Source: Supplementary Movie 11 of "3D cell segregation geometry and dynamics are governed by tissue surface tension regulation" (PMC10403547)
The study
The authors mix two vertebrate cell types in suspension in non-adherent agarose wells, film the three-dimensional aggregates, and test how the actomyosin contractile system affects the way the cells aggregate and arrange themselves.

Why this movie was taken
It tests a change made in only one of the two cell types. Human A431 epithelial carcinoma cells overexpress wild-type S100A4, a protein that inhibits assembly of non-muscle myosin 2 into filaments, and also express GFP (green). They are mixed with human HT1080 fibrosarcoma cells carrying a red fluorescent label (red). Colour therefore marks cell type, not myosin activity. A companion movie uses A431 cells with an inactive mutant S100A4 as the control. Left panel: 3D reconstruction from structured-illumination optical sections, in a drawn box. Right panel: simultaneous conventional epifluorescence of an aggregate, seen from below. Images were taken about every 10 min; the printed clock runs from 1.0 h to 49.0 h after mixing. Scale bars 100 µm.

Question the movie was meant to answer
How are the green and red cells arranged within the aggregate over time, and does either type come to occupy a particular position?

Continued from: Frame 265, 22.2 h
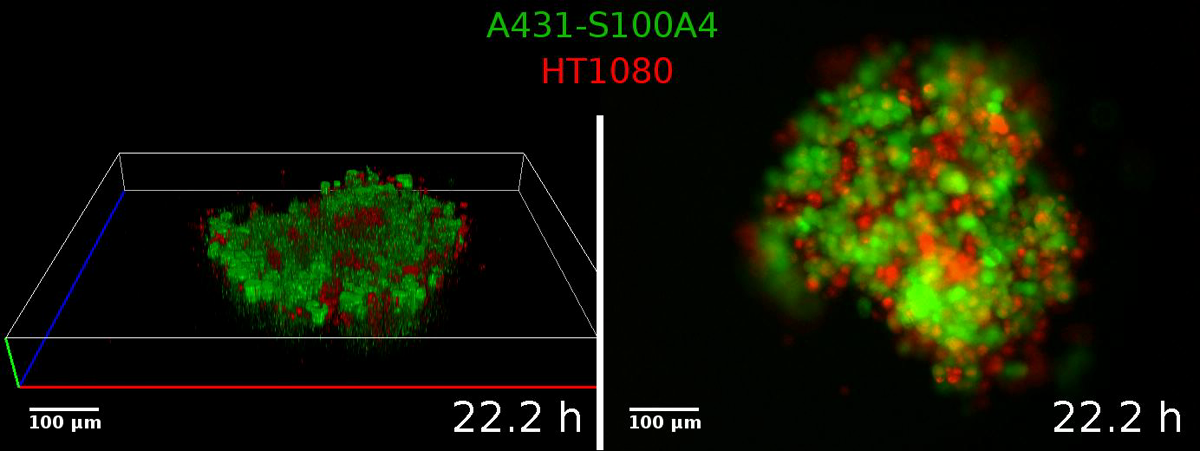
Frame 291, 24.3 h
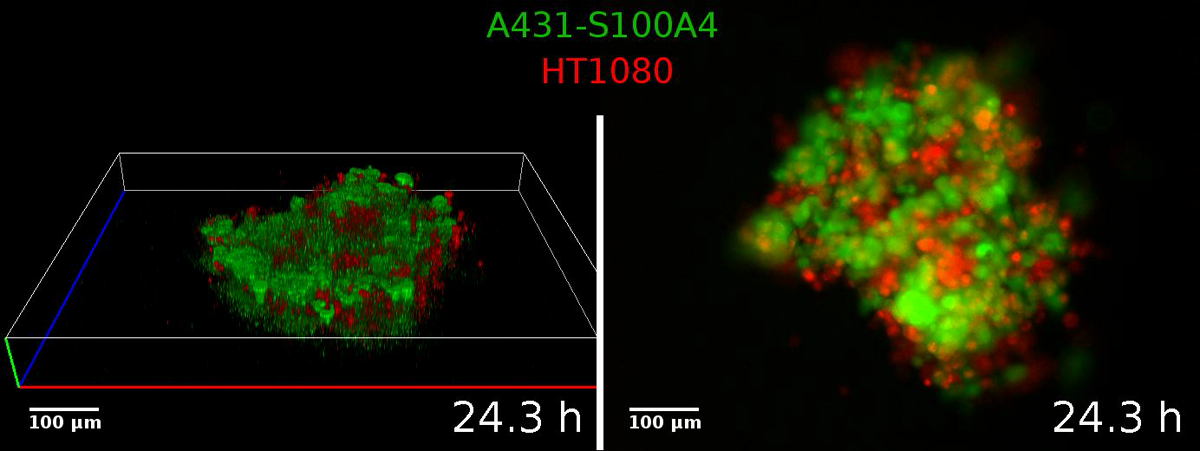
Like cells are rounding up into compact clusters across the aggregate, while its overall width stays nearly constant. The blurred A431-rich flap becomes a rounded knob at the tip of the arm, so its cells probably balled up together, although the flap tilting into focus would also sharpen it. Beside the indentation, the brightest A431 cells form a smoother, better-bounded mass, which partly revives the condensation I doubted at 19.5 h. A431 cells can therefore minimise their free surface despite S100A4, perhaps through strong adhesion or residual myosin activity.

HT1080 cells draw into a denser clump against that mass, and A431 cells join into a broad band from the arm toward the middle. HT1080 cells also fringe the indentation and the lower margin, outside A431 patches, and show more along the near side flank in 3D. That argues against A431 cells enclosing HT1080 cells, but deep HT1080 clumps remain, so neither type holds the surface. The changes arrive in two updates, leaving their speed unresolved.

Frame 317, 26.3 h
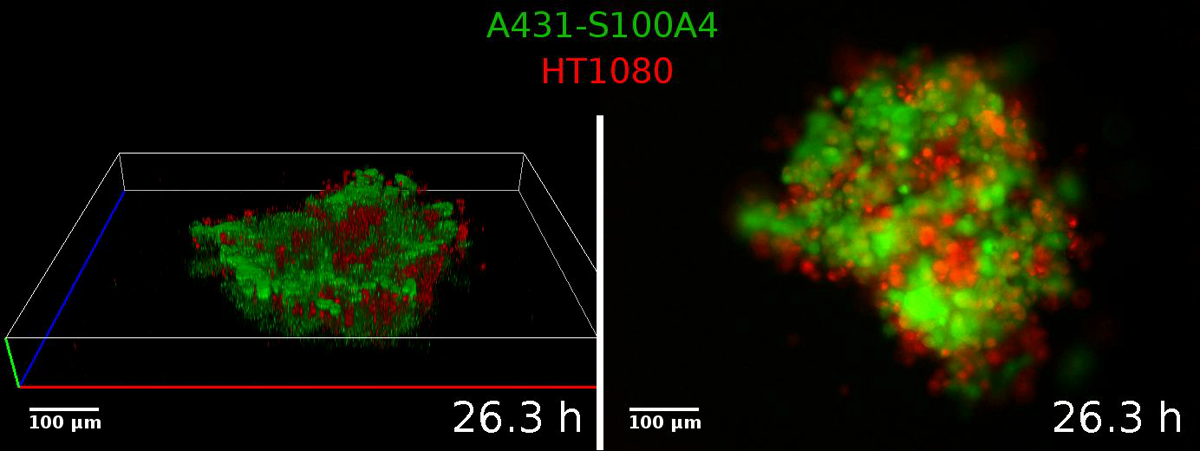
Like cells keep strengthening their contacts while the aggregate's arm deforms, with almost no change in overall width. The rounded A431 knob at the arm's tip gives way within the first image update to a blurred patch, which then becomes a narrow tongue, with HT1080 cells beneath it. My reading at 24.3 h that those cells had balled up together therefore looks too strong; the overhanging tip in 3D suggests that it mainly tilted or lifted.

The A431 band at the arm's base brightens and loses cell outlines, and the mass beside the indentation broadens. Spreading E-cadherin contacts or piling-up could do this without any change in GFP. The HT1080 clump against that mass persists, favouring real cohesion, but the upper HT1080 group separates into small round cells, so its contacts are probably weaker.

In 3D, A431 ridges border HT1080-rich patches in the middle, yet HT1080 cells still fringe the indentation and outer flank. Local segregation continues, without enclosure by either type.

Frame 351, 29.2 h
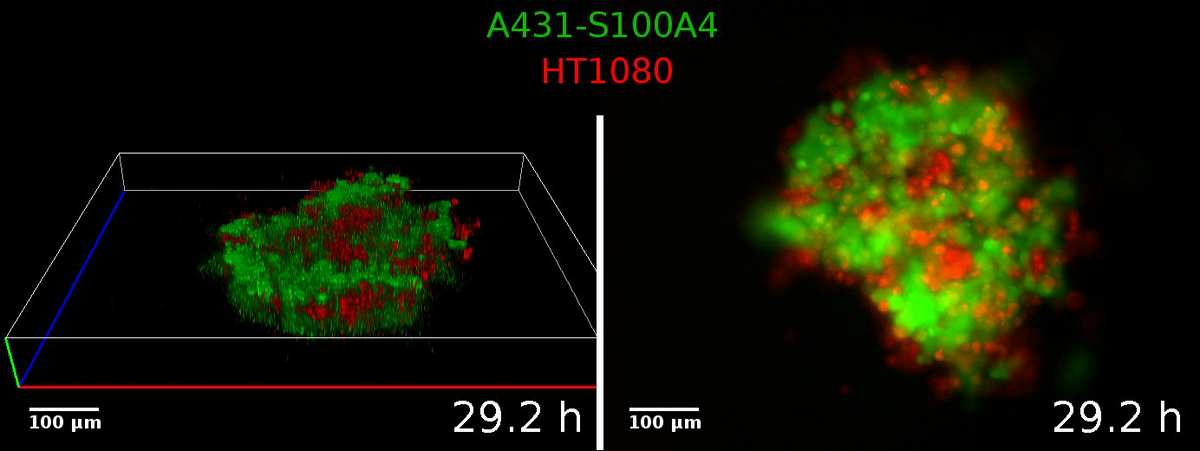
The aggregate is pulling its arm back into the body while like cells consolidate inside. The A431 tongue at the arm's tip shortens and broadens over several updates, and in 3D the thin overhang gives way to a blunter, thicker flank. Cells there are probably still joined well enough to transmit tension, with either cell type supplying the pull, although tilt could also shorten the arm.

A431 cells along the upper flank lose their separate outlines and form a smooth, rounded lobe and a broad neighbouring patch, as expected if E-cadherin contacts keep widening, with some blur adding to it. The upper HT1080 group, which I took at 26.3 h to be weakly joined, draws back into a denser clump, so its loosening was temporary or a matter of focus. The larger HT1080 clump beside the bright A431 mass persists.

HT1080 cells also remain around the outer margins, so coarser patches still do not amount to enclosure by either type.

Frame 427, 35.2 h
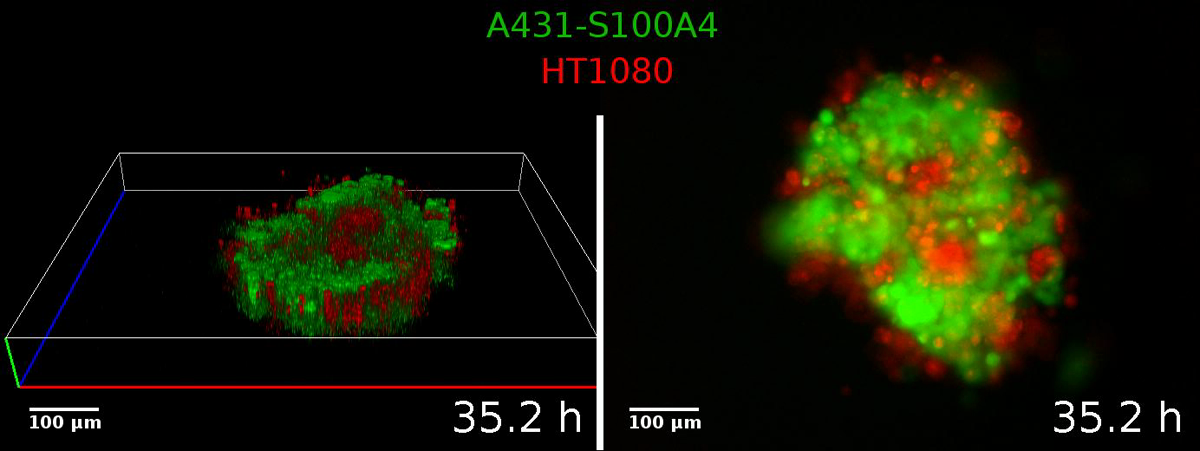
The mixture is settling into coarser same-type territories as the aggregate becomes more compact. Over several updates, the arm's A431 tongue merges into a broad, smooth patch with few visible cell borders, and the width falls by a tenth, mostly because the arm is taken back. In 3D the irregular sheet looks more like a thick-walled drum. Tension is probably spreading around more of the rim, although the indentation persists and either type could supply the pull.

The two central HT1080 clumps survive throughout. The one beside the bright A431 mass rounds up and loses cell outlines, as strong like-cell cohesion would produce. A431 tissue increasingly surrounds both in the plane. Between centre and margin, HT1080 cells now dominate only about a tenth of the area, so the A431 body is clearing itself of them.

HT1080 cells thus come to hold two places at once. Outside, they form a chain along the indentation and cover more than half of the outline, though no more of it than at 29 h. Inside, they hold the middle, which in 3D also shows HT1080 cells ringed by A431 tissue. A431 cells keep the band between and still reach the rim, notably at the arm, so sorting is incomplete.

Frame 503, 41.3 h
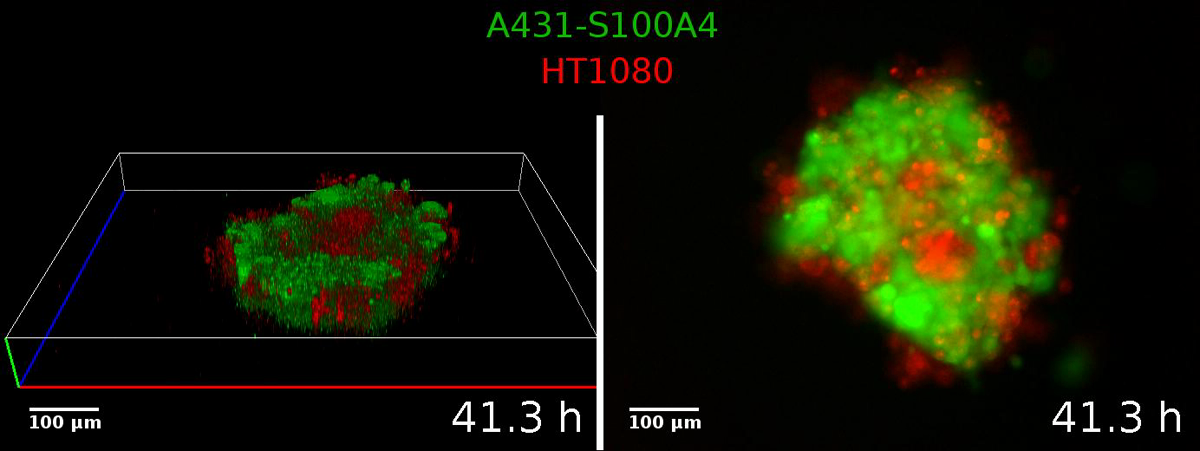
The mixture is slowly consolidating its territories, with little further overall contraction. The larger central HT1080 clump gathers adjacent cells and rounds into a smooth-edged mass by about 38 h, then keeps its place with a slightly looser outline. That growth and persistence favour real like-cell cohesion. A431 cells in the arm form a brighter, better-bounded patch, and those along the upper rim in 3D bulge as smooth, rounded knobs, so they still cohere despite S100A4, although focus contributes to the sharpening.

At the margin, the HT1080 chain along the indentation parts in the middle. One cluster stays in the corner beside the arm and another below, and the smooth A431 dome between them is left facing the medium. HT1080 cells therefore bead up on the A431 body instead of spreading over it, probably because they adhere better to one another than to A431 cells, or because the A431 surface is too slack to favour being covered.

In 3D, the broad HT1080 area on the near wall shrinks to patches with A431 cells between them. HT1080 cells thus hold outer clusters and the centre, with A431 tissue between, and neither type encloses the other.

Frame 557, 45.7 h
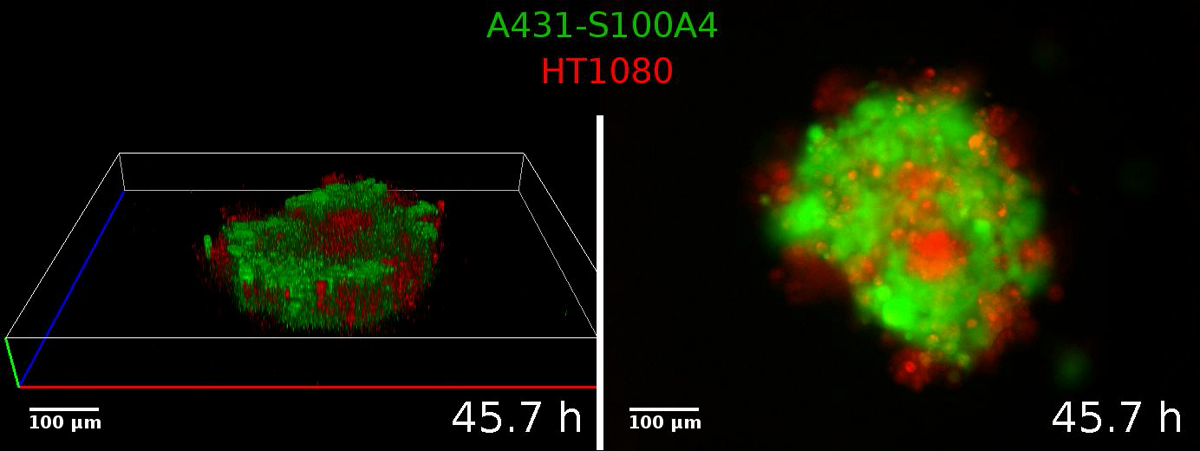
The two cell types are now refining an arrangement they have largely settled into, since the aggregate keeps its width and its main territories stay put. The larger central HT1080 clump steadily loses its ragged outline and becomes a rounder, more uniform mass by 45.7 h, as expected if its cells minimise their boundary with the surrounding A431 tissue. The upper clump becomes more diffuse, so its cells may be dispersing or moving out of focus.

At the margin, HT1080 cells gather into a broad, blurred lobe in the corner of the indentation beside the arm, and those on the lower flank bulge outward as rounded clusters. The A431 dome between them stays bare, so these cells are thickening their clusters without covering the A431 surface.

The mutant-control aggregate is ordered differently at this age: HT1080 cells line nearly the whole outline and A431 cells hold the centre. Here HT1080 cells keep the centre as well as part of the rim, and A431 cells keep a sizeable part of the surface. In other tissues the type with lower surface tension tends to lie outside (PMC5450835), so weaker A431 contractility would probably shift the balance this way, without reversing it at the rim.

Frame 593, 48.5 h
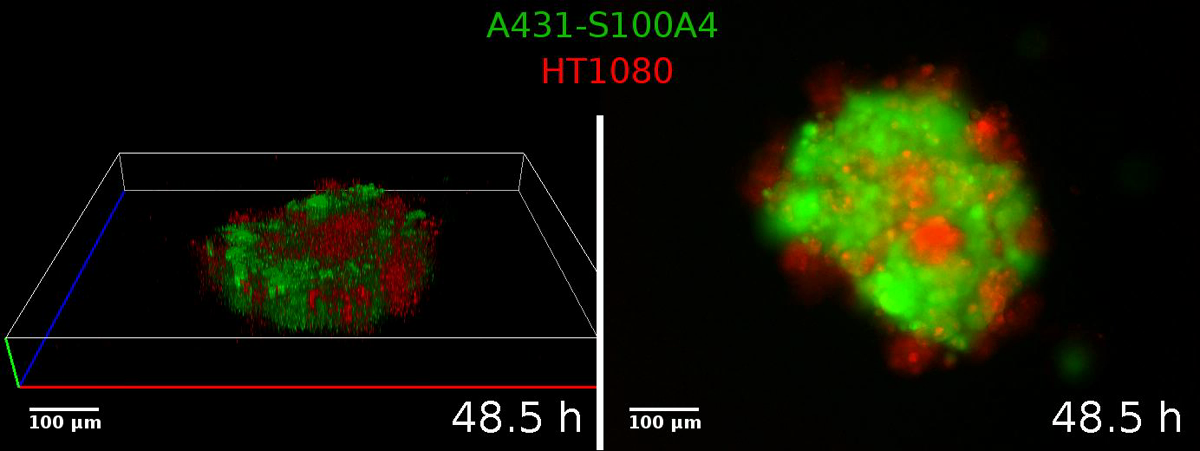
The two cell types end the movie by tidying the borders between their territories, with only slight further compaction. The larger central HT1080 clump gradually loses its looser lower skirt and becomes a compact oval. Its cells probably drew inward to reduce contact with A431 tissue, although some may have left the focal plane. In the A431 mass beside the indentation, a distinct round bulge that persists through most of the interval merges with its neighbour into one smooth dome by the last update, so these cells still round up together despite S100A4.

At the margin, the HT1080 lobe condenses on the side next to the arm but still fills the corner of the indentation. Another HT1080 group brightens along the upper flank, and in 3D HT1080 cells show over more of the near wall, though weaker A431 signal there exaggerates this.

HT1080 cells therefore remain at much of the margin and at the centre, while A431 cells hold the band between and still reach the surface. Segregation is clear; enclosure is incomplete.

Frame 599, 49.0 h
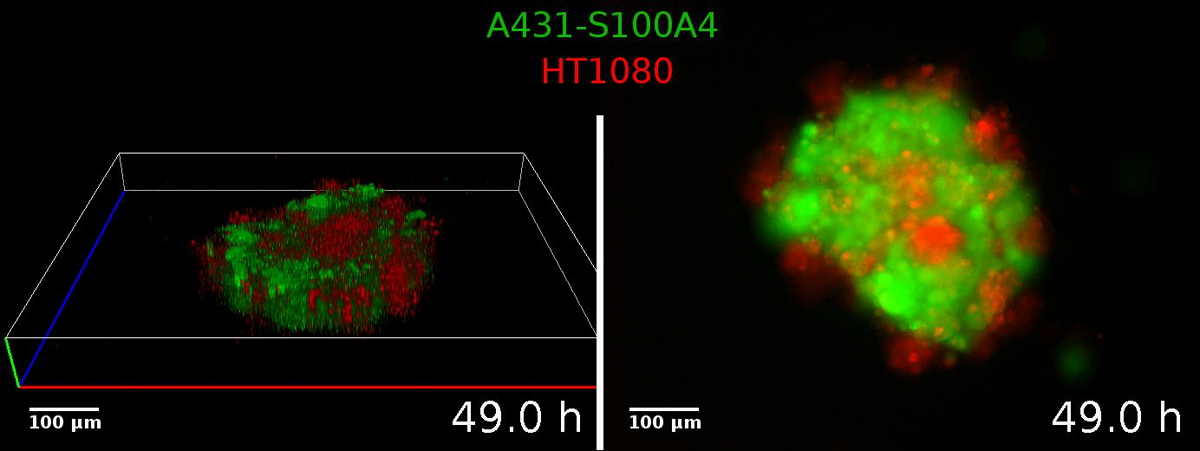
Nothing new is reported over this half hour: the HT1080 clump, the A431 dome and the marginal HT1080 clusters are identical, most probably one image held while the clock advances, so the stillness says nothing about mechanical equilibrium.

The state reached can be read. The loose mixture of nearly 600 µm has become a cohesive, still indented aggregate a little over 400 µm across. A431 cells form most of its connected body, so S100A4 has not prevented cohesion. HT1080 cells dominate over half of the outline, as separate clusters, and also hold the centre, where both views show them. The clump could be enclosed or lie on the lower surface; its depth is unresolved.

The mutant-control aggregate is more compact by now, about 360 µm, with HT1080 cells around nearly all of its rim and A431 cells filling its centre. Relative to it, the order here is reversed at the centre and only weakened at the rim. That fits a lower surface tension in the A431 tissue, which would favour leaving it exposed, although one aggregate of each kind cannot prove the cause.

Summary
Two tumour cell types, able to pull only on one another, built a cohesive tissue from a loose suspension. Cadherin adhesion probably widened contacts while cortical actomyosin drew them together; neither was imaged. At 1 h mostly round, intermixed cells formed a shallow disc nearly 600 µm across. The disc drew in by about a twentieth by 3.7 h, then mainly exchanged neighbours and formed small like-cell groups through 11.5 h. Between 15.5 and 17 h it contracted lopsidedly into a kidney shape. Like cells then consolidated: by 29.2 h A431 cells formed broad patches with few visible borders, while HT1080 cells gathered in central clumps and along margins. The arm was drawn back into the body by about 35 h. Thereafter the territories were refined slowly, ending at 49 h as an irregular aggregate a little over 400 µm across. The mutant-control aggregate ended smaller, at about 360 µm, and in a companion movie A431 cells alone compacted less with S100A4 (to about 430 µm, against 375 µm for the mutant). S100A4, which reduces myosin filaments in A431 cells (PMC3343272), therefore probably weakens compaction without preventing cohesion.

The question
The cells segregate into three zones, but neither type encloses the other. Both types share rim and centre until about 15 h. By 17 h HT1080 cells dominate about 70% of the outline, and this does not increase afterwards. From about 26 h the A431 body clears itself of HT1080 cells, which end as separate marginal clusters and as a central domain seen in both views, with A431 cells forming the band between and still exposed along part of the surface. In the mutant control the order is simpler: HT1080 cells come to line nearly all of the rim (about 80–90%) and A431 cells fill the centre. Compared with it, the arrangement here is reversed at the centre and weakened at the rim. That fits a lower surface tension in A431 tissue, but one aggregate of each kind cannot establish the cause.

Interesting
1. Around 40 h the HT1080 cells along the indentation part into clusters and leave a smooth A431 dome bare. HT1080–A431 adhesion may be too weak, or A431 surface tension too low, for HT1080 cells to spread over it. The clusters are clear; the mechanism is a guess. Measuring contact angles in paired single-type spheroids, with and without cadherin blocking, would test it.

2. A central HT1080 domain persists from about 26 h and its larger clump rounds up, while the control has none at the end. It could be a core enclosed by A431 tissue, or part of a layer on the lower surface. I am confident it persists, but not of its depth. Clearing and confocal or light-sheet sectioning would decide.

3. The aggregate indents on one side near 16 h and never fully rounds. Uneven cohesion may let local tension buckle a thin sheet. The control also becomes lobed and lopsided before it compacts, so S100A4 is not needed for this, and uneven seeding could contribute. Replicates, and laser cuts or myosin inhibition in one cell type at a time, would separate these.

